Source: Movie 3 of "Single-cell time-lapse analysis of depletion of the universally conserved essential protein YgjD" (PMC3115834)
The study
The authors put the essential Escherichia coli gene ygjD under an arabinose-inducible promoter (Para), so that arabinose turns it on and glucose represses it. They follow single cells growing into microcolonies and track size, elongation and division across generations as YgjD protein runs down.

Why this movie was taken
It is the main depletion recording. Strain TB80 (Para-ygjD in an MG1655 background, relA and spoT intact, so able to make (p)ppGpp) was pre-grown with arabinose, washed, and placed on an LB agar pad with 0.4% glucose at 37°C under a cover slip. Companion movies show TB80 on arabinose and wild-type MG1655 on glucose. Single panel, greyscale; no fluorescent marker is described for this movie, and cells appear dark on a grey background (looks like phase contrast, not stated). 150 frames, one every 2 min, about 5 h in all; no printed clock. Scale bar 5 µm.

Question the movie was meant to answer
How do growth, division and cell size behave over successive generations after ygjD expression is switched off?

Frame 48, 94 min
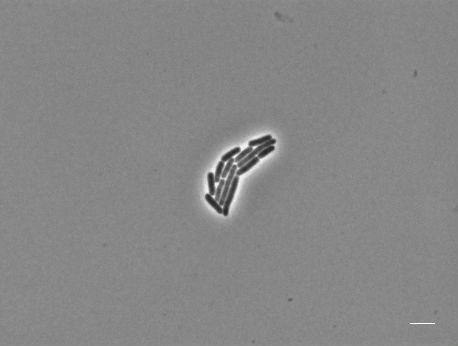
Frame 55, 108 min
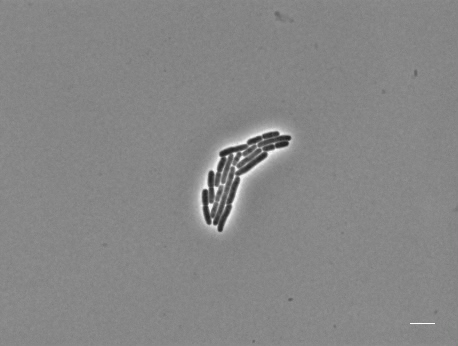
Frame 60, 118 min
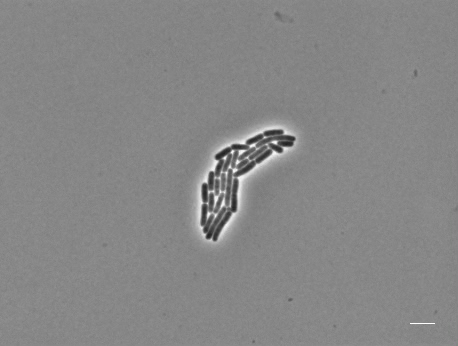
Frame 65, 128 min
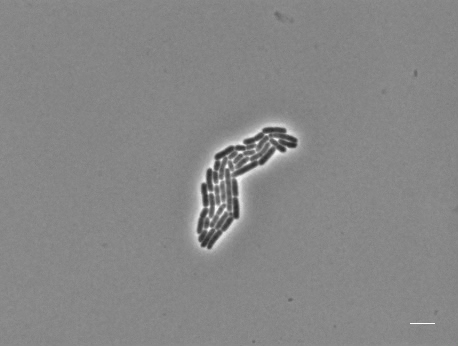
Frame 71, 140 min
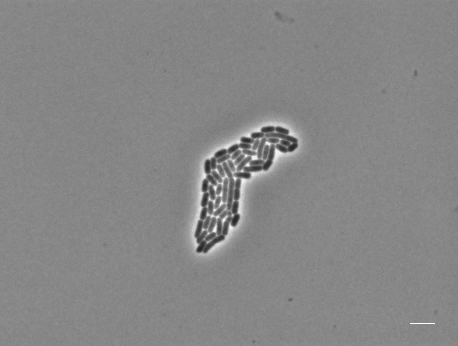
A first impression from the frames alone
After about 94 min the colony adds area at a nearly constant absolute rate: exponential growth gives way to linear growth. The notes describe a gradual lengthening of doubling time (24, 35, 50, 80, 110, 150 min) without noticing its form. Chaining the notes' area ratios from roughly 85 µm² at 94 min gives about 140 µm² at 118, 190 at 140, 250 at 168, 325 at 200, 425 at 246 and 520 at 288 min. That is roughly 2.2-2.8 µm² per min throughout, and rough dimensions on the contact sheets agree. Equivalently, doubling time rises in proportion to biomass: 24 min times the sixfold increase since 94 min gives about 150 min, as observed. This is what is expected if growth is limited by a fixed, conserved stock that is no longer made but not destroyed, such as stable YgjD or the t6A flux it supports, which was in excess until about twelvefold dilution. Substantial Para leakage would instead give a plateau in doubling time, and YgjD breakdown would make the absolute rate fall. The form of the slowing may therefore tell us about protein stability and the size of the excess without a label. Inference from one colony with coarse areas.

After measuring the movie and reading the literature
Depleted colony switches from exponential to near-linear growth
In the one colony filmed, bacteria that stop making an essential protein grow exponentially for about 100 minutes and then add area at a nearly steady rate for over three hours, but the one filmed colony lacking the ppGpp alarm signal does not hold a steady rate, so the line cannot be read as proof that the leftover protein is stable.

Bacteria that stop making an essential protein live on what they inherited. If that stock is neither renewed nor destroyed and sets the pace of growth, a colony should add biomass at a constant rate. The first reader proposed that the YgjD-depleted colony does this because YgjD, or the tRNA modification it supports, is stable.

The tests that would establish this are missing: no YgjD, t6A or (p)ppGpp measurement goes with this curve, founders were not pre-grown at graded arabinose, and no second TB80 depletion movie is deposited. The one test that could be run, the TB84 depletion, came out against it.

The growth form itself is seen in one of one TB80 colonies. Doubling takes about 25 min until roughly 100 min; then area rises at 2.29 um2 per min to 298 min, R2 0.9994, where a single exponential misses nearly eight times more. It is not exact. The rate peaks near 110 min, dips near 170 and rises gently later; after 150 min a curve clearly beats a line. Removing the bright gaps between cells lifts the growth exponent to 0.11-0.18, where zero is linear and one is exponential.

Ordinary causes do poorly. Late in the movie the interior expands as fast as the whole. Three of three undepleted controls are still exponential past the area where this colony turns, though only one lasts as long.

Dilution is a reasonable inference. Rate tied to diluted biomass fits better than rate tied to time in both depletion colonies, and by my reading the mean rates in Fig. 4A fall from generation 4 to 6 about as linear growth requires, though generation 3 to 4 does not match. But TB84, which cannot make (p)ppGpp, climbs to 6.1 and falls to 1.1 um2 per min. Free fits return negative loss in one strain and positive in the other. Protein stability cannot be read from these curves; leak plus loss could imitate the line.

The paper plots the falling elongation rate per cell to generation 6, but no area curve or linear growth was found in what I read; Fig. S6 was not opened. The nearest opened work uses growth during dilution to measure protein excess or shows linear growth under genome dilution. This is one more case of a known kind.

What remains is a contrast of one colony per strain. It may reflect (p)ppGpp, different starting YgjD, or how far each stock was diluted; at matched fold increase TB84 is the faster one.

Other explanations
1. Strict stable-YgjD stock with a sharp excess threshold (about 15% as the whole explanation). For: the overall line in 1 of 1 TB80 colonies. Against: TB84 (0 of 1), the worse fixed-loss fit, the dip and late rise.
2. Residual ygjD expression plus protein loss, or a graded stress response, mimicking a line over a sixfold range (about 20%). For: late upward curvature, m = 0.19 after 150 min, and negative fitted loss. Not excluded; no test available here.
3. DNA-limited linear growth (about 5%). For: (p)ppGpp curbs replication initiation (established knowledge) and genome-limited E. coli tends to linear growth (PMC11666246). Against: Fig. S8 shows DNA filling the small TB80 cells and dilute DNA in TB84.
4. Nutrients, crowding or rim-only growth (about 4%). Against: 3 of 3 controls, interior growth. Limits: only the chloramphenicol control lasts as long as this movie, and at 120-200 min inner bands read somewhat lower than the whole (8.9 and 8.2 v 9.6; innermost 5.5 from two time points only).
5. Segmentation or packing artefact (about 4%). Against: three thresholds agree. For: removing gaps raises m to 0.11-0.18, so part of the straightness is packing.
6. Growth rate falling with time only (about 2%). Worse fit in 2 of 2 colonies, for one time function tried.

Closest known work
Nearest opened: PMC11383435 (passages; later version PMC13004021 seen only in search). Essential-gene knockouts in Acinetobacter baylyi; areal growth rate stays constant for generations while the protein is diluted, and rate against inferred protein level gives overabundance. Same: excess, dilution, growth as readout. Differs: organism, genes imaged (murA, ftsN, dnaN, dnaA), and no linear phase in the passages read.
PMC11666246 (passages). Replication-blocked E. coli converges toward linear growth as a fixed genome is diluted. Same: fixed stock, linear growth. Differs: DNA, not YgjD or t6A.
Seen only as search openings: PMC9090333 (resistance-gene deletion), PMC12472773 (S. aureus Gcp/TsaD depletion, smaller cells), PMC4330362 (YgjD complex and t6A).
Left as new: the growth form of this one TB80 colony (near-linear total area for about 200 min), and its contrast with one TB84 colony. Searches found no ygjD case, within open PubMed Central titles and abstracts only.

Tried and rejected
Rim-limited growth: rejected for 200-298 min; at 120-200 min inner bands were somewhat lower and the centre had only two usable points, so weaker there.
Threshold artefact: rejected. Gap artefact: not wholly rejected, gaps contribute some straightness.
Crowding or pad limits: unlikely from 3 of 3 controls; at stricter thresholds the TB80-arabinose and MG1655 masks break up, so only the lenient threshold and frames before border contact were used.
Cell narrowing hiding a volume change: none seen.
Time-only rate: worse fit in 2 of 2.
DnaT comparison: not testable after 160 min.
YgjD loss from curve fits: not identifiable, negative in one strain and positive in the other.
Cell counts: suggest 138 to 280 cells between 198 and 298 min, which would go against division having stopped, but the watershed over-splits cells (clearly in TB84), so no claim is made.

